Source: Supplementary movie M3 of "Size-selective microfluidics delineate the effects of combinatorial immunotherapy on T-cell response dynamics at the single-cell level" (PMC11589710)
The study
The authors build a microfluidic chip with an array of traps meant to pair single cells of very different size, and use it to study contact between mouse bone marrow-derived primary macrophages (about 16-20 µm) and CD8+ T cells from OT-1 mice (about 4 µm).

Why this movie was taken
It covers the last step of the loading protocol. Each trap has a large-cell capture cup, a small-cell capture cup, a pairing compartment and support pillars. Macrophages and then T cells have already been loaded from opposite sides; now the flow direction is reversed and the rate raised to 10 µl/min. The view is a single grey-scale panel of many traps, apparently transmitted light with no fluorescent marker. Arrowheads and numbers in the last frame were added by the authors. Macrophage treatment, frame interval and scale are not given.

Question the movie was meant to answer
What happens to the cells held in the traps when the flow is changed, and how many traps hold one cell of each type afterwards?

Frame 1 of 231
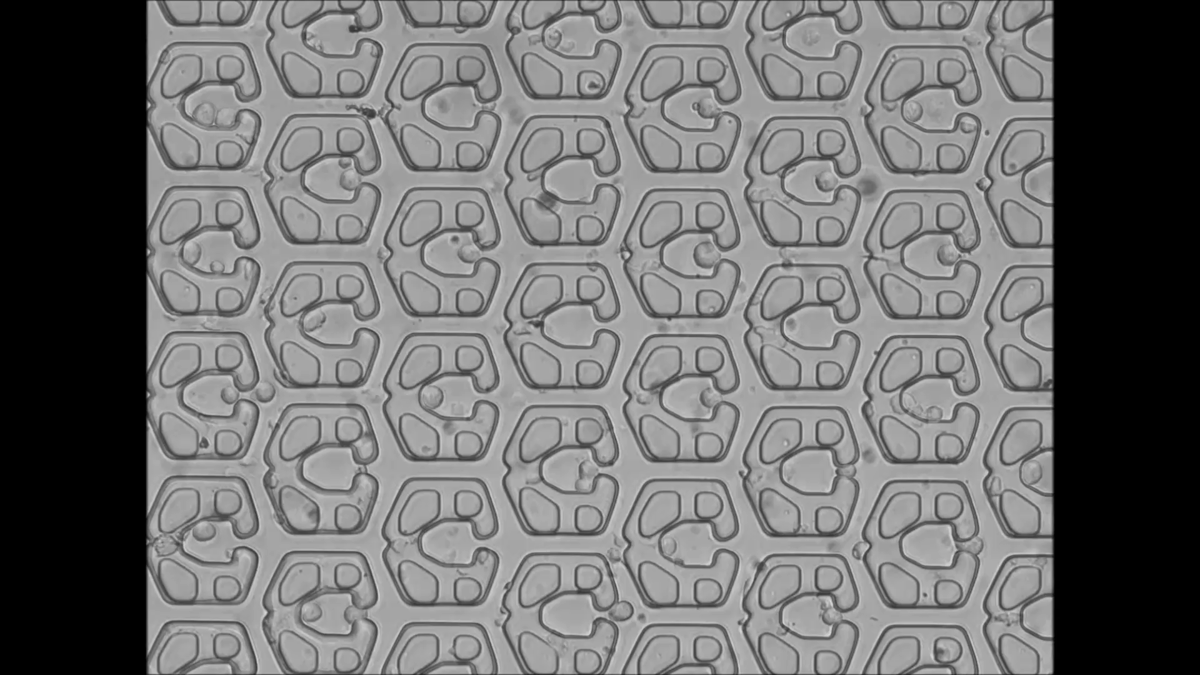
This system pairs single mouse macrophages with OT-1 CD8+ T cells so that contact can be followed one couple at a time. OT-1 receptors are known to recognise an ovalbumin peptide on MHC class I, so a macrophage displaying it could engage its partner, but this movie tests only the step before that: placing the cells together. Flow carries cells into size-matched cups, and reversed, faster flow should sweep both types into the shared compartment. A cell in or outside the narrow neck must deform its membrane and actin cortex to pass, whereas one already at the inner mouth only has to let go.

The large cells, probably macrophages, are mostly rounded, as expected of suspended cells that have not spread. Several sit just inside the mouth, one is pinched in a neck, others lie deep, and one trap has a large cell on each side of its neck. Some compartments are empty and at least one holds two large cells. Reversal has probably begun, because a companion movie of this field from the preceding step ends with several of the now-deep cells still at their mouths. Smaller bodies lie beside some large cells. Three dark ones already held the same spots at the start of that companion movie, so they are probably stuck particles or older cells, and proximity here does not establish an immune synapse.

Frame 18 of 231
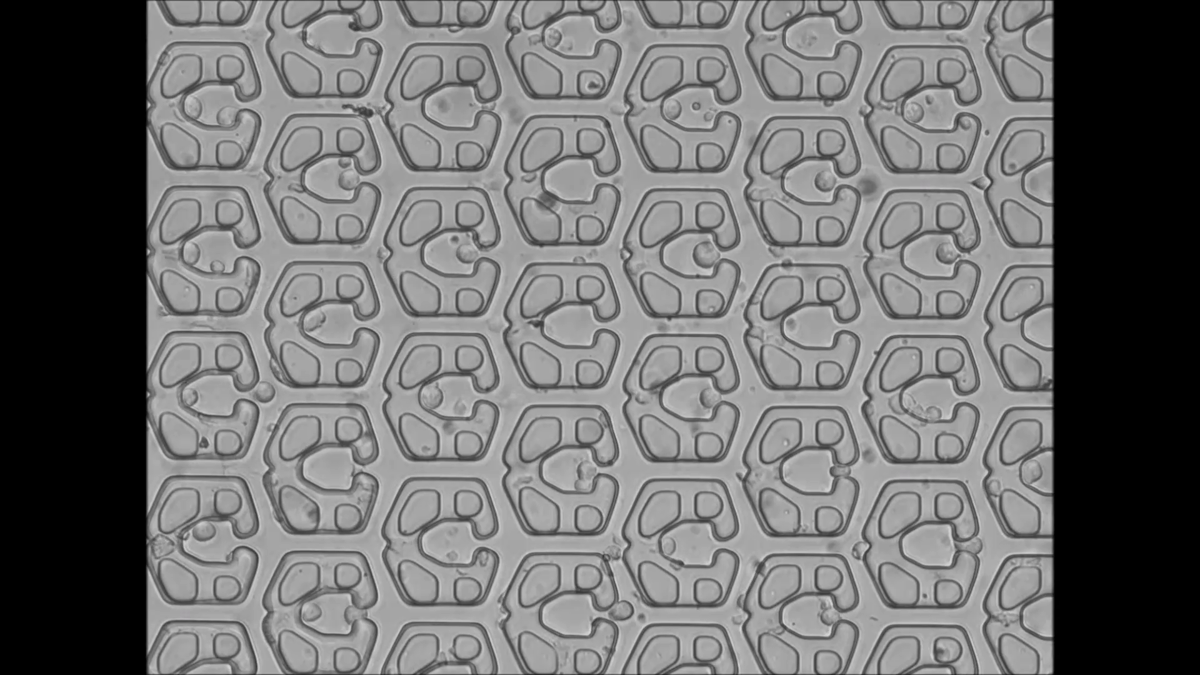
Flow is now driving large cells, probably macrophages, from the mouth toward the closed end of their compartments, which confirms the reversal suspected at frame 1. In the trap with a large cell on each side of its neck, the inner cell stays put and then lies at the far wall, while its neighbour remains outside. Earlier in the interval, the cell beside a small dark body moved deep into its compartment, leaving that body behind, and one of two touching large cells separated from its partner.

All three cells move the same way and end against the closed end, which fits passive transport better than crawling. The image is renewed only about every sixth frame, so the speed of each crossing cannot be judged. Drag probably overcomes weak adhesion or friction at the mouth. Most mouth-held cells have not moved, perhaps because they are larger, stiffer or stickier, or because local flow differs.

Small bodies, possibly T cells, newly appear beside a large cell in an upper trap, making a candidate pair. Identity and stable contact remain unproven.

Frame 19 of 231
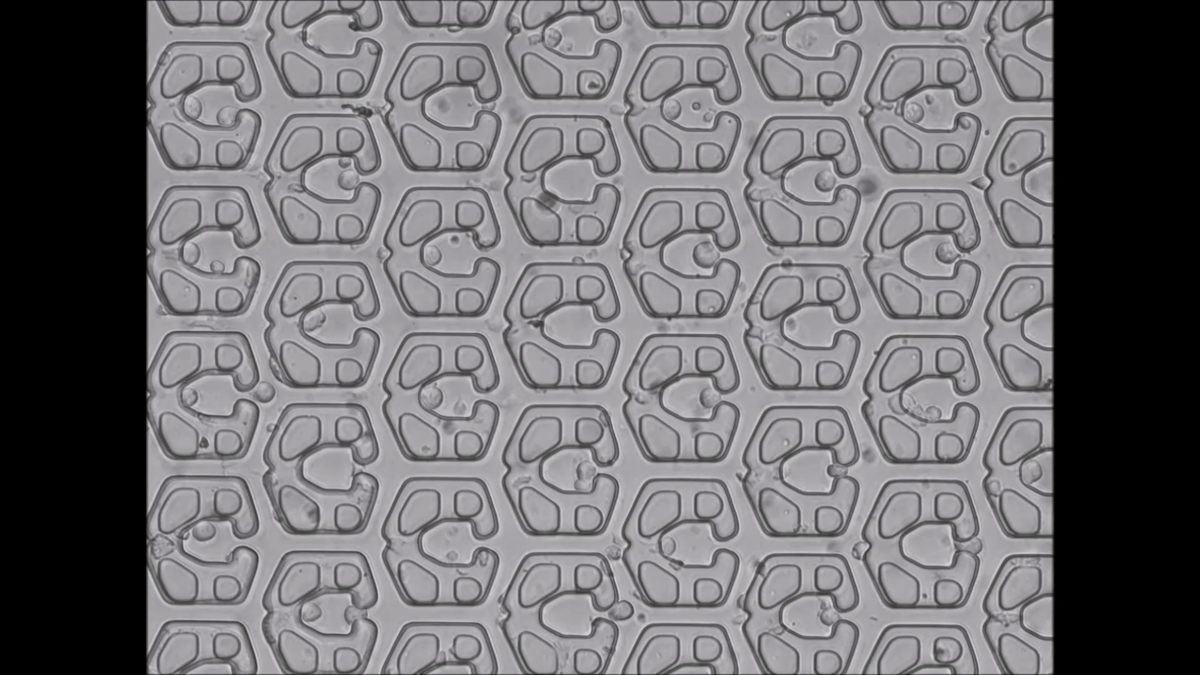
Another large cell, probably a macrophage, has let go of the inner mouth and been carried to the closed end of its compartment, in a trap left of centre. It has crossed more than one cell diameter since the last renewed image, while the other mouth-held cells stay where they were. Release therefore happens cell by cell, as expected if each has its own threshold set by adhesion, fit and local drag. The cell already lay inside the compartment, so this step probably broke a weak hold at the mouth and shows no squeezing through the neck.

A small dark body that sat beside this cell does not move with it. The two were not firmly joined, and their earlier closeness was no sign of a stable contact. In the companion movie of the preceding step, this body held the same spot while the large cell was swept past it the other way, so it is probably stuck to a surface or is a particle at another depth, and is a poor candidate for a T cell.

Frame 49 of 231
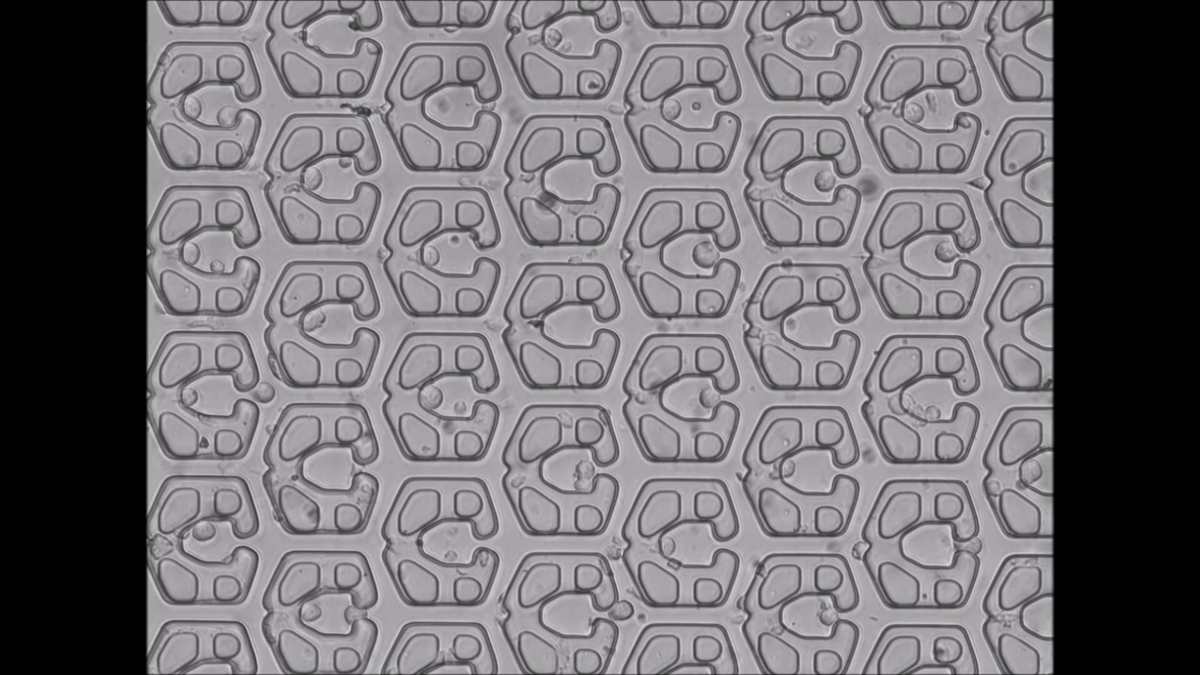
Flow frees two more cells, and one of them shows the squeezing that earlier releases did not. In a trap right of centre, a cell pinched in the narrow opening bulges into the compartment, then lies at the closed end as a rounder body. In the companion movie of the preceding step, opposite flow had pulled this cell from the same compartment into the neck, so its membrane and actin cortex have been deformed and have largely recovered. Its size leaves its type uncertain.

In an upper-left trap, a large round cell, probably a macrophage, stays at the inner mouth for the first part of the interval, then is carried to the far wall. The small dark body beside it remains behind. It kept that place in the companion movie too, so it is probably fixed to the wall and was no stable partner.

Several other large cells stay at their mouths or outside them, so resistance differs between cells or traps. In one upper compartment, small bodies that had entered near the mouth have gone; being inside a compartment does not guarantee that a possible T cell is retained.

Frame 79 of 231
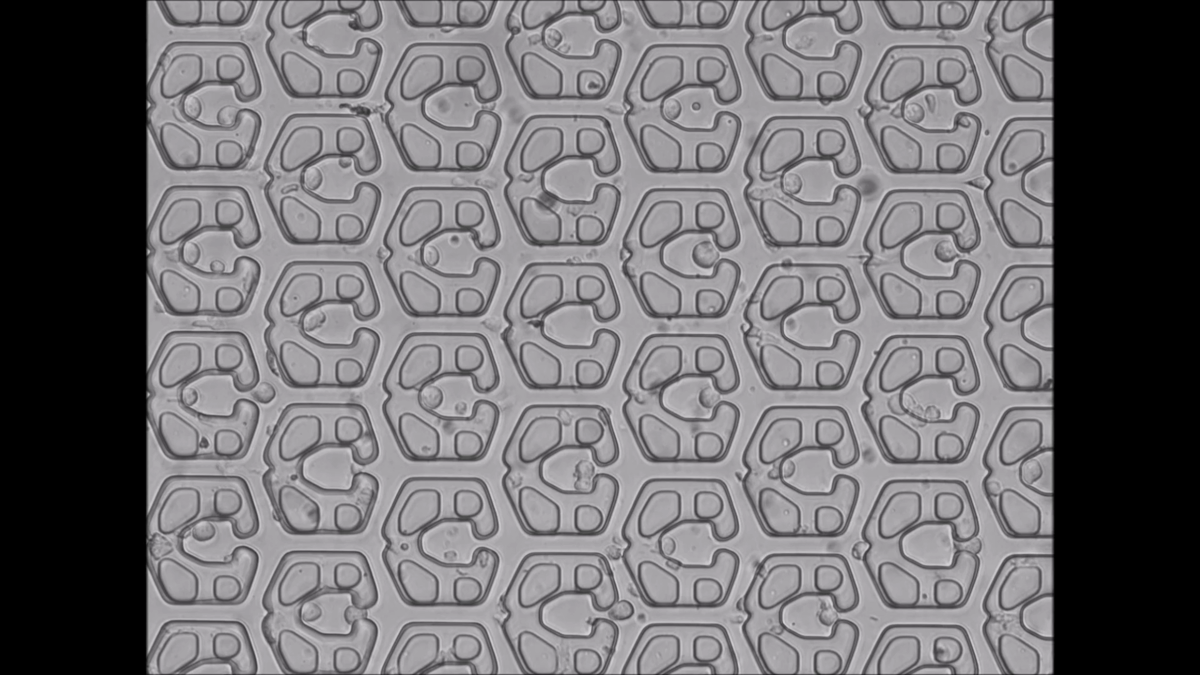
Flow releases one more round, large cell, probably a macrophage, in an upper trap right of centre. The cell holds just inside the mouth for most of the interval, then lies against the closed end and stays there. That long hold followed by full transfer repeats the threshold-like release seen before. Because it was already inside and keeps its round outline, weak adhesion or friction probably gave way, with no evidence of squeezing. Debris-like material at the closed end does not amount to a T-cell partner.

At the far-right edge, a small dark body appears overlapping the compartment wall beside a large cell, next lies outside the closed end, downstream of it, and then is gone, while the large cell stays. It travels with the flow straight across the line of the wall, so it was probably passing above or below the focal plane and never shared the compartment. Other mouth-held cells persist, so releases are becoming sparse, probably leaving the more strongly held cells.

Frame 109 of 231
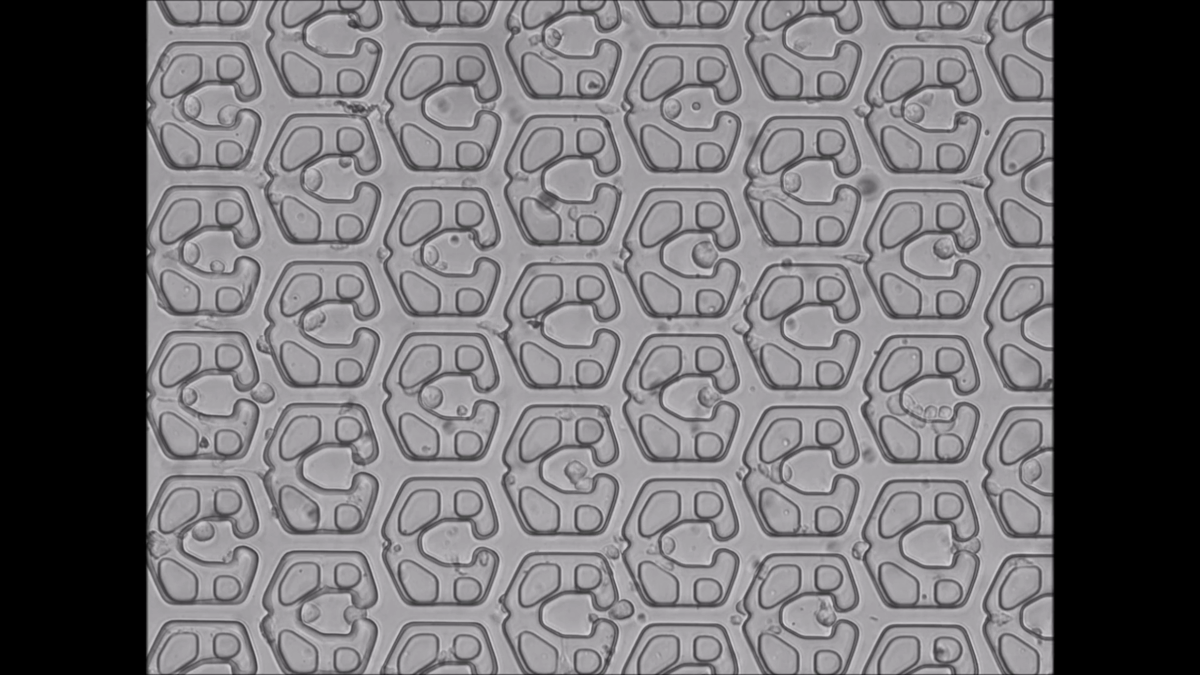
Flow now tests how well the closed ends hold what they have caught, and no large cell makes a full jump from the mouth. In the trap right of centre whose cell was squeezed in through its neck, that cell starts to slide out again across the line of the closed end and is partly beyond it by the end. In an upper central trap, a small companion of a large cell shifts to the side wall and then lies outside it. The walls probably leave a gap or outlet through which soft bodies can be pushed.

Below centre, a lumpy body at the inner mouth swings inward late in the interval but stops short of the far wall, as if drag broke some contacts while others held. It suggests a cell cluster or a dying, blebbing cell.

Left of centre, a small pale body newly lies close to a deep large cell, making a one-to-one candidate if it is a T cell. In a right-hand trap, rounded bodies form a row beside the larger cell, so that compartment holds a multiple. In another trap left of centre, a round large cell keeps a separate small companion.

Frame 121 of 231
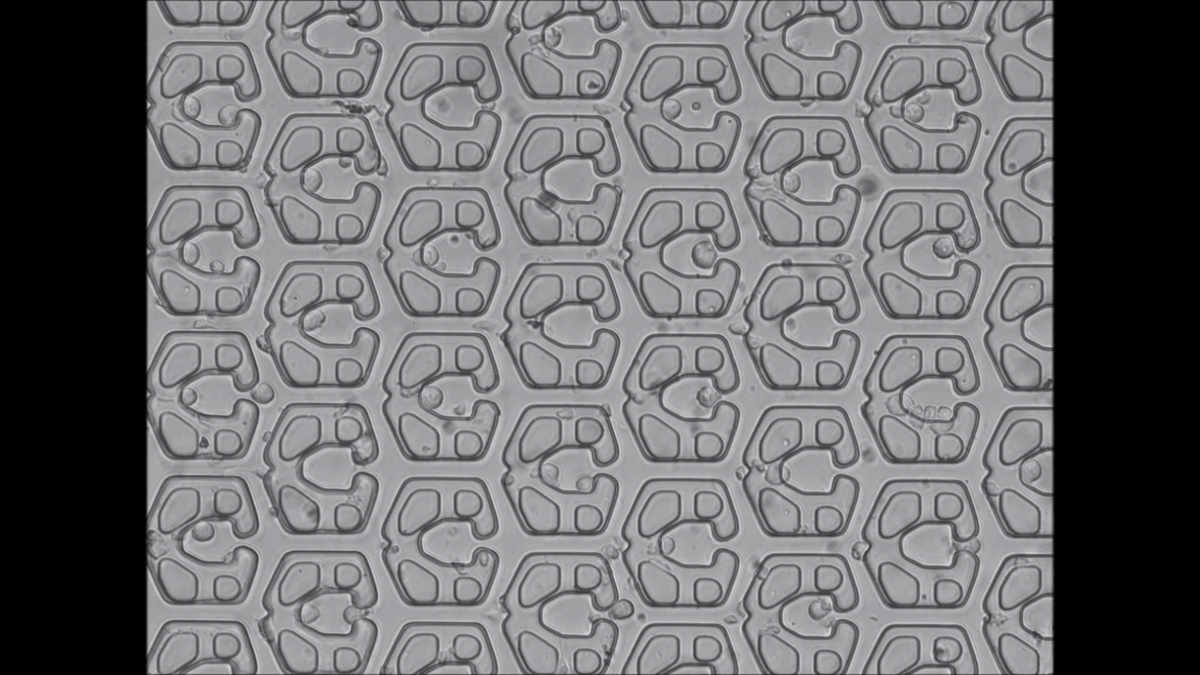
The lumpy body below centre now comes apart under flow, which resolves its partial release. A round, large cell, probably a macrophage, reaches the closed end early in the interval and stays there, while a second, paler body remains against the lip of the mouth. In the companion movie of the preceding step this compartment already held two sizeable bodies, so the cluster reading holds: probably two loosely attached cells, whose contact failed before the outer one's hold on the wall did. The body left behind could be another macrophage or a dying cell and looks large for a T cell.

In a lower-right trap, the cell in the mouth shifts inward late in the interval and looks rounder, which could be a beginning release or just a turn. Retention at the closed end is not secure everywhere: the cell that was partly beyond the wall right of centre slides further, and its pale body now straddles the wall. It probably deforms to pass a shallow gap, though its depth is not visible. The row of bodies and the two candidate pairs left of centre persist.

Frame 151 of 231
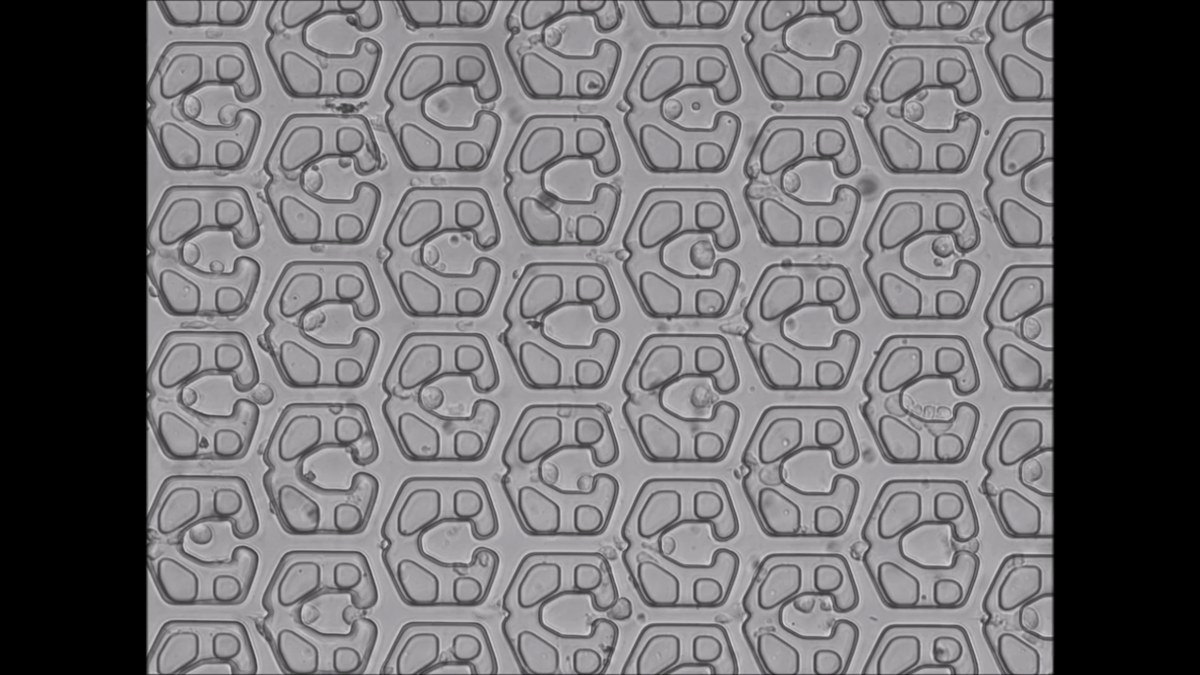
Flow still delivers cells, including small ones, but it also pushes one out. In two traps at the right edge, a large round cell, probably a macrophage, now lies at a closed end that was empty; their mouths are out of view, so whether each was released from the neck or newly arrived is unknown. Late in the interval a small dark body lodges against the upper edge of a deep large cell in an upper-left trap, a new one-to-one candidate, and another small body appears next to a large cell still at its mouth near the right. Left of centre, a dark body lodges in an empty compartment with no large cell beside it.

The cell straddling the wall right of centre now lies mostly outside its compartment, still pale and rounded, so the closed end did not retain it.

In the other trap left of centre, the small companion loses contrast and leaves only a faint outline, which may mean a change of focus, flattening or death; its departure cannot be claimed. The lower-right mouth cell moves inward and now looks like two bodies against the side wall, probably a loosened cluster. The row of bodies persists.

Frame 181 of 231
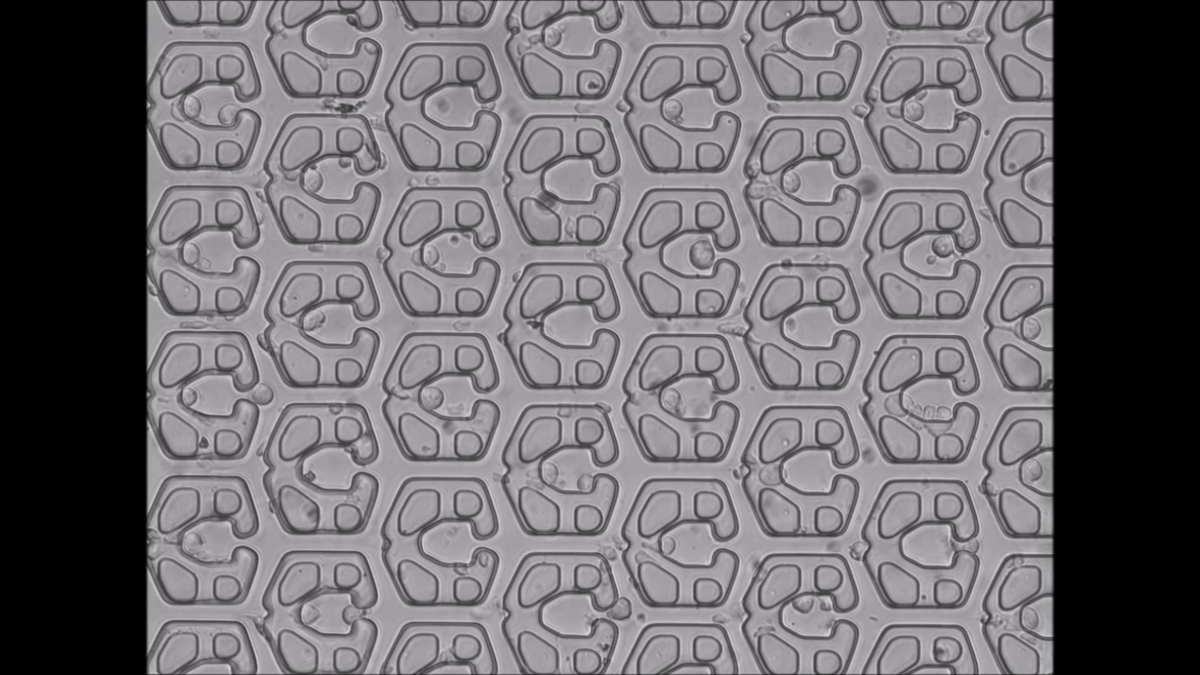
Flow now does what the loading step is designed for: small bodies come to lie at large cells already held at closed ends. In an upper trap just right of centre, a small round body that had stayed in mid-compartment since the start now lies against the large cell, probably a macrophage. It was also there at the start of the companion movie, before the preceding flow shifted the large cells, so it may be a body freed from the floor more than a newly loaded T cell. Later in the interval small material appears at the large cell in the lower left, which had just settled deeper, and a small pale body appears near the one below centre. Last, on the far left, a pale body long held at the side wall shifts next to its large cell; at over half that cell's width, it looks big for a 4 µm T cell. Drag can explain these meetings without antigen recognition.

Below the first trap, a large cell leaves the mouth and rounds up at the closed end; a smaller dark body leaves the lip afterwards and similar material appears beside it, suggesting a loose cluster released in turn. A large cell about a third wider than its neighbours still blocks a central neck.

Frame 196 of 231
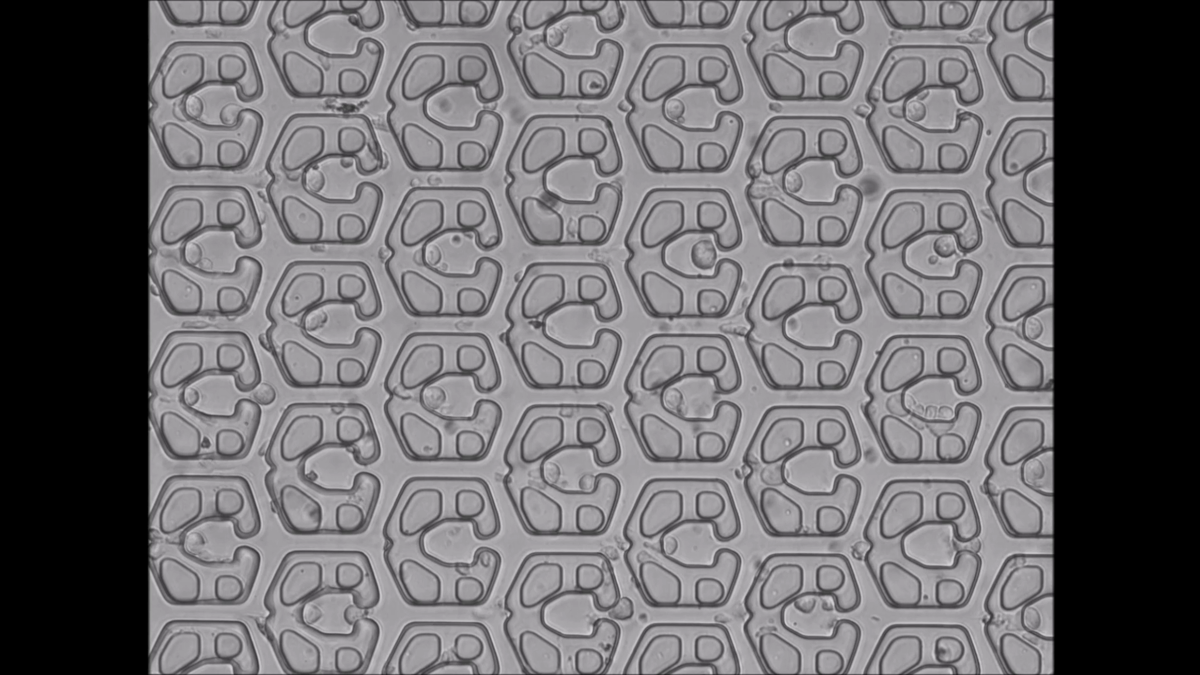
Two more candidate pairs appear while the large cells stay put. In a trap left of centre, the faint outline of the earlier small companion is lost from mid-compartment, and a small pale body now lies at the lower edge of the round large cell, probably a macrophage. The companion probably was carried there, which would make its earlier fading a change of focus or shape and not a loss. At the right edge, a small pale body newly lies beside a large cell that has held its closed end since the start. If these are T cells, both traps now hold one of each type.

Nothing else rearranges, and loose debris that moved at most earlier steps is unchanged. The pairs therefore appear one at a time in an otherwise still field, so these may be selected images and their spacing says nothing about speed. The slight displacement of the whole field is shared by the trap walls and is not migration.

The large cell inside the central mouth and another outside a left-hand neck remain where they were, held by adhesion, tight fit or stiffness, or sheltered from flow. Deep cells stay rounded without visible spreading, so holding looks mainly mechanical.

